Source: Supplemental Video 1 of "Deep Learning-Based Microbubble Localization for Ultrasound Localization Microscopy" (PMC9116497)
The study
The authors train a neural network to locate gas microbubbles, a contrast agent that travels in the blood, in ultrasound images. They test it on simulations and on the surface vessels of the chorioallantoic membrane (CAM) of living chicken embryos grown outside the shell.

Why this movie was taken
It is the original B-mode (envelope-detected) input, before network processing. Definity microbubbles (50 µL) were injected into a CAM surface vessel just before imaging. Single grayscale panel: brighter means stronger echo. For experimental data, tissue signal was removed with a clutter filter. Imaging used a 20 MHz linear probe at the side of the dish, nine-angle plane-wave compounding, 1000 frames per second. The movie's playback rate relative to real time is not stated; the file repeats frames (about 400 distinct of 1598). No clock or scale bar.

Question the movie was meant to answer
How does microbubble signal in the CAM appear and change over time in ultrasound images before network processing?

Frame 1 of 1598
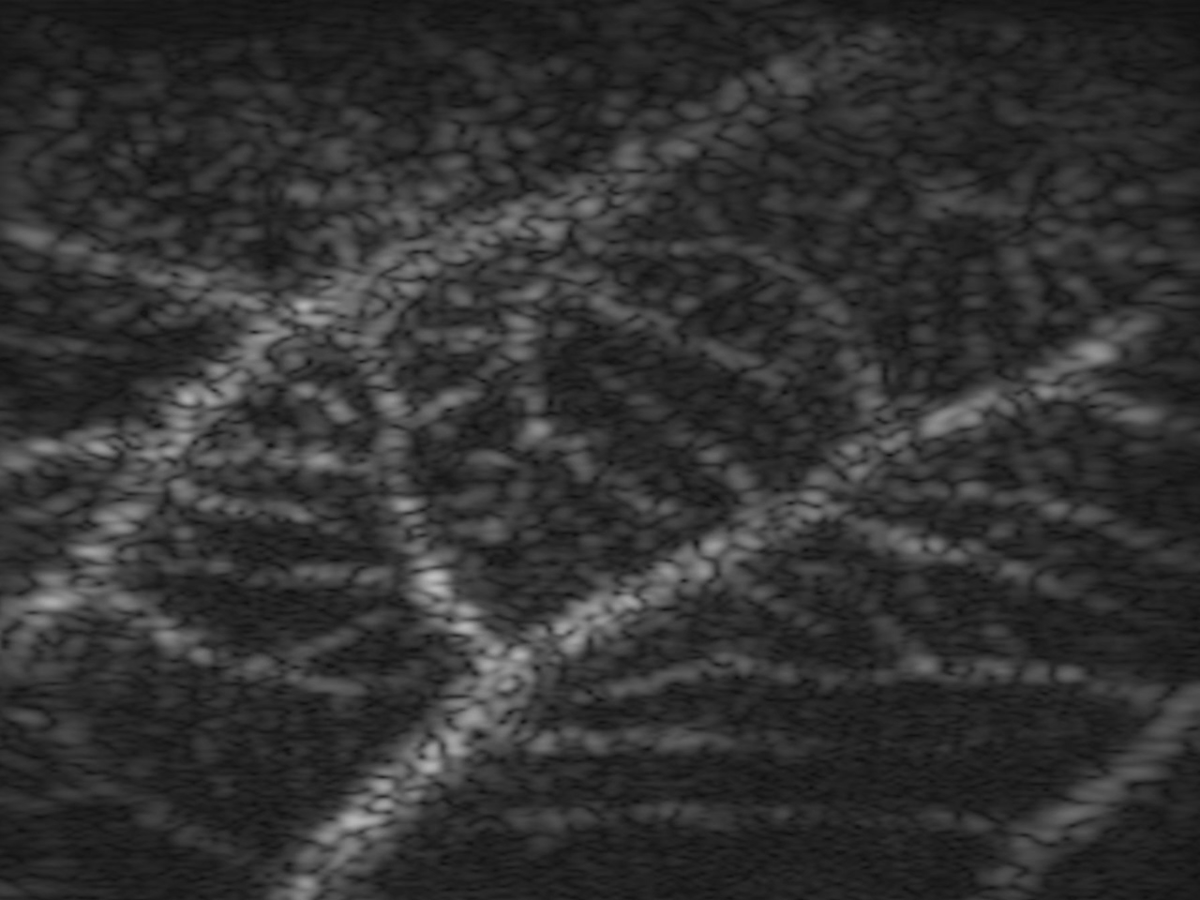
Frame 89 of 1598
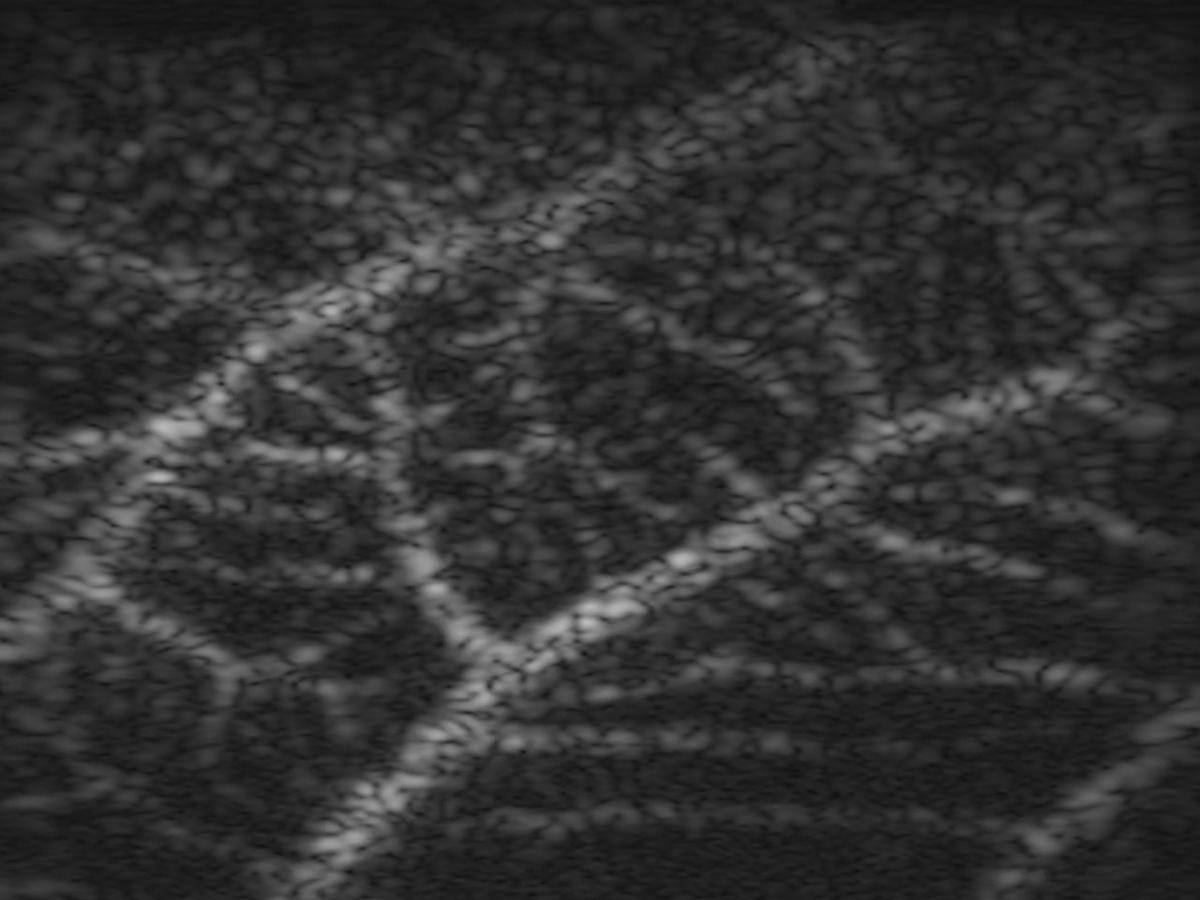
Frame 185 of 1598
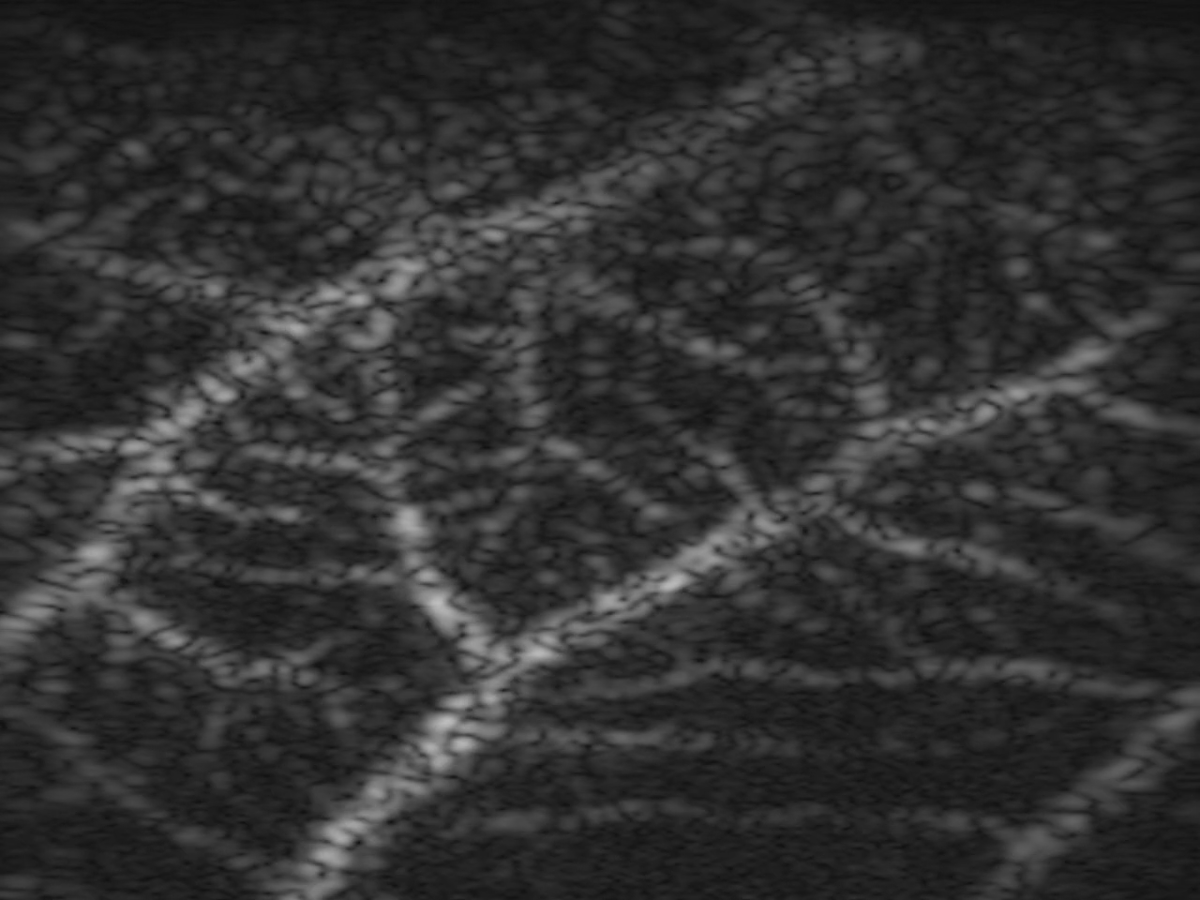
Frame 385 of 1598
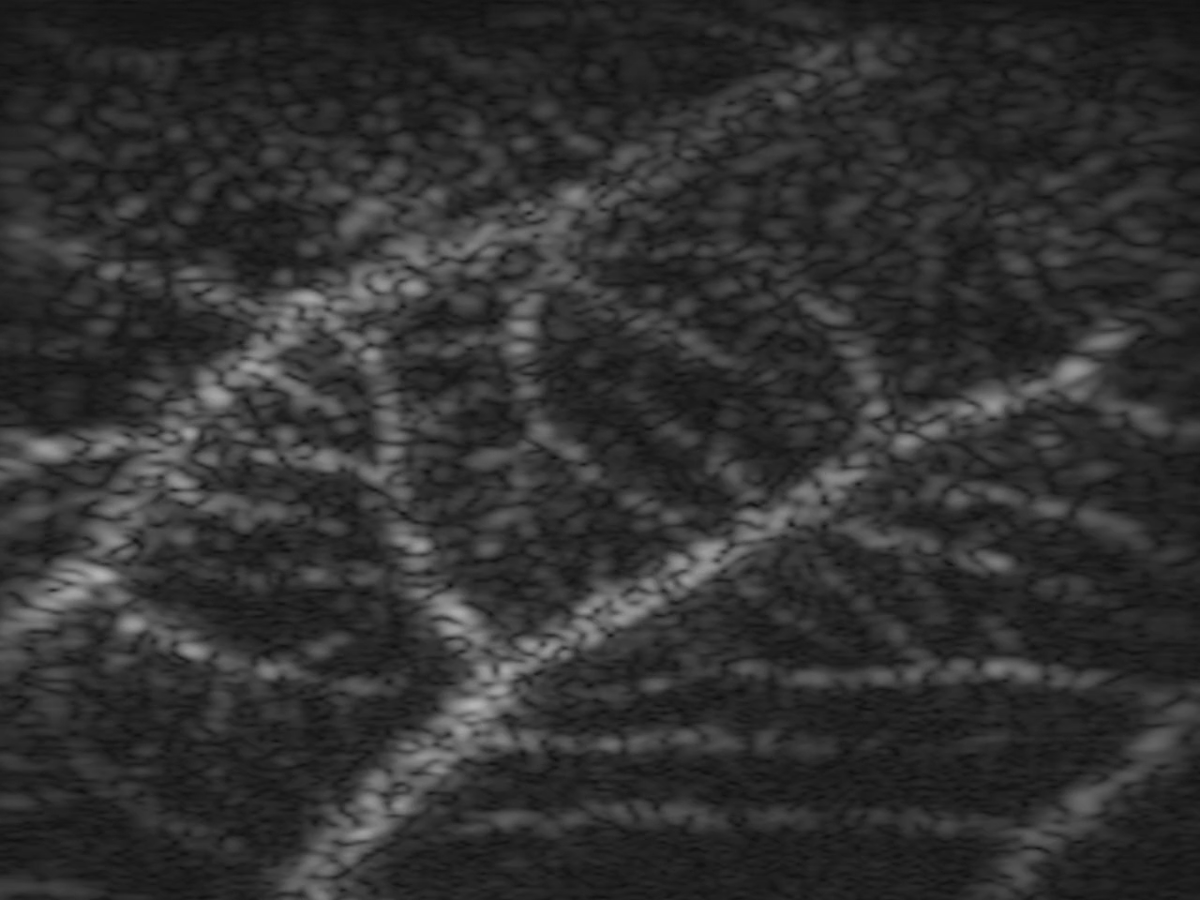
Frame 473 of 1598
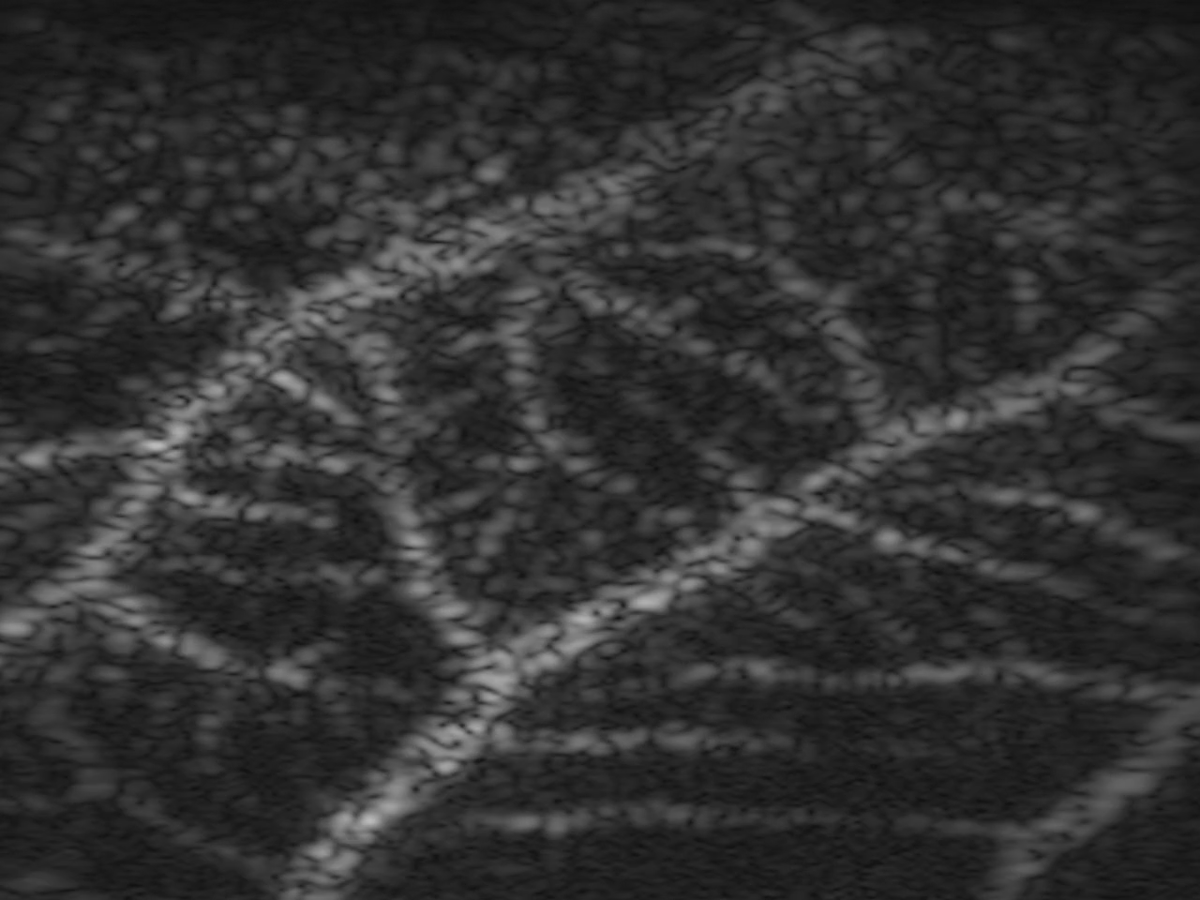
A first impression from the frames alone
Venous-side flow pulses almost as strongly as arterial-side flow, nearly in phase. Seen (from the notes' tracking): echoes slow near frames 230, 640, 1040 and 1450 and speed up severalfold after each, in twigs running away from the upper trunk and in twigs running into the lower one. Established: resistance and compliance usually damp and delay the pulse across small arterioles and capillaries. Inference: this bed may have a low-resistance, low-compliance path. Alternatively, venous pulsation could come back from the heart, or be passed on by the adjacent pulsing artery or by membrane motion. The notes give no artery-to-vein delay, and that delay is the most informative missing measurement.

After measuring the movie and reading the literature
Small veins pulse nearly as strongly as arteries
In one chick embryo's breathing membrane, blood in at least four small veins sped up and slowed down with each heartbeat by nearly the same fraction as in nearby small arteries, roughly 20 to 45 thousandths of a second later.

First, what could not be tested. There are no pressure, diameter or unfiltered tissue data, no second embryo, and no other movie long enough to repeat the result. The mechanism is therefore inferred.

Each heartbeat drives a surge of blood through the chick's chorioallantoic membrane. Arterioles and capillaries are expected to smooth it before the veins. The first reader thought the veins pulse almost as strongly as the arteries and nearly in step. I tracked speckle along vessel centrelines.

The pulse is real. The image cycles every 402.5 frames, about 149 beats per minute at the stated 1000 Hz. Kept frames are all distinct. Flow runs away from the upper trunk and toward the lower trunk. Two long twigs, M1 and M2, run away from the lower-right vessel, with a venous twig, L5, between them.

In four venous twigs the swing averages 0.89 of mean speed, against 0.86 in four arterial twigs, ratio 1.04 (95% 0.89-1.24); L5 against M1 and M2 gives 0.97. These twigs were selected for quality. Noisier arterial twigs swing more, and adding U9, N3 and L7 lowers the ratio to about 0.86. 'Nearly as strongly' holds; 'undamped' does not follow.

Relative to M2 the four veins lag in 15 of 16 twig-beats. The group lag is 32 frames (19-43) and L5's is 39 (31-48), so 'nearly in phase' means about a tenth of a beat late. Against a clean split, arterial twig U9 also lags, and M1 and M2 scatter by up to 16 frames.

Membrane motion is excluded: drift is at most 0.03 px per 3 frames against flow of 0.4-2 px. The tracker recovers simulated speeds and finds nothing coherent off vessels.

I favour forward transmission of a pressure wave, at about 60%. Pulsation sent back from the heart, or coupling from adjacent arteries, remains possible. Swing is significantly larger far from the trunk in only one of four veins, and arterial twigs show a similar gradient, so that test does not decide. The lag is too short for blood to cross half a millimetre within it, though phase alone cannot exclude crossing one beat later.

The source paper did no tracking and shows no speed waveform in the text read or in Figs. 12-14. But PMC10461750 already reports arterial and venous pulsation with a slight venous delay in this membrane. What is left is modest: a normalised swing comparison in small twigs and a numerical lag.

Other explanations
1. Venous pulsation sent back from the heart (about 20%). For: same rate; near/far phase does not resolve direction; the near/far swing test is confounded. Against: no near-trunk excess in 4 of 4 veins, and venous rise follows arterial rise with similar shape.
2. Mechanical coupling from neighbouring pulsing arteries (about 15%, or as a contributor). For: arteries and veins lie within about 0.5 mm. Against: would need equal sustained swing along whole twigs with a lag. Diameter was not measured, so not excluded.
3. Membrane or probe motion (under 2%). Against: drift at most 0.03 px per 3 frames against 0.4-2 px. Only residual motion in filtered data could be measured; unfiltered data are not available.
4. Tracker, frame-repeat or clutter-filter bias (about 3% for the pulse existing; larger for exact swing). Against: synthetic recovery, no repeats, off-vessel nulls. For: fast-phase speed in M1 and L2 depends on frame lag; SVD filtering may remove slow bubbles.
5. Vessel misclassification (a few % for L5, L2, L3; more for L8 and L9). Class rests on flow direction and taper. L9 was first drawn as a lower-trunk twig and reassigned partly by its early phase, which is partly circular; the M1/M2-L5 result does not use it.

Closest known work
Nearest: PMC10461750 (Deep-SMV; relevant passages opened; figures not seen). Same: 1600-ms CAM acquisition, speed cycling at 2-3 Hz in regions marked Art and Vein, slight delay of the venous peak. Differs: reports 'less dramatic cycling' in draining vessels and reads the delay as time for bubbles to cross the capillary space; the passages read give no swing normalised to mean and no delay in ms. Possibly the same or a sister dataset; not established. Left as new: a normalised venous-to-arterial swing in small twigs and a numerical lag.
PMC4696805 (passages opened): arterial wall motion distinguishes CAM arteries from veins; walls, not speed.
PMC11182162 (passages opened): normal retina venule/arteriole amplitude 0.59, delay 2.7% of beat; carotid-cavernous fistula 1.71 and 10.7%. Different tissue and measure, analogy only.
PMC13607996 (passages opened): low-amplitude umbilical venous oscillation growing toward the fetus, opposite to the L5 gradient.
PMC6303259 (passages opened): 1000 fps CAM flow near the heartbeat maximum; no venous pulse comparison in the passages returned.

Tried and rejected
Trunk speeds: speckle decorrelates within 3 frames at peak flow, so the folded curves are aliased, and they even appear out of phase; not used. U2-U7, L4, L6, and most A, B, N and V twigs were too noisy, too fast or of uncertain class. Local decorrelation phase map: coarse arterial-to-venous trend only, saturates in fast vessels. Movie 2 decorrelation not usable and partly disagrees. Near/far swing as a test of pulse direction: confounded, since M1 and M2 show a similar gradient. Word search of the source paper uninformative. Off-vessel strips gave no coherent motion. Could not be run: pressure, diameter, unfiltered tissue motion, further beats or embryos.

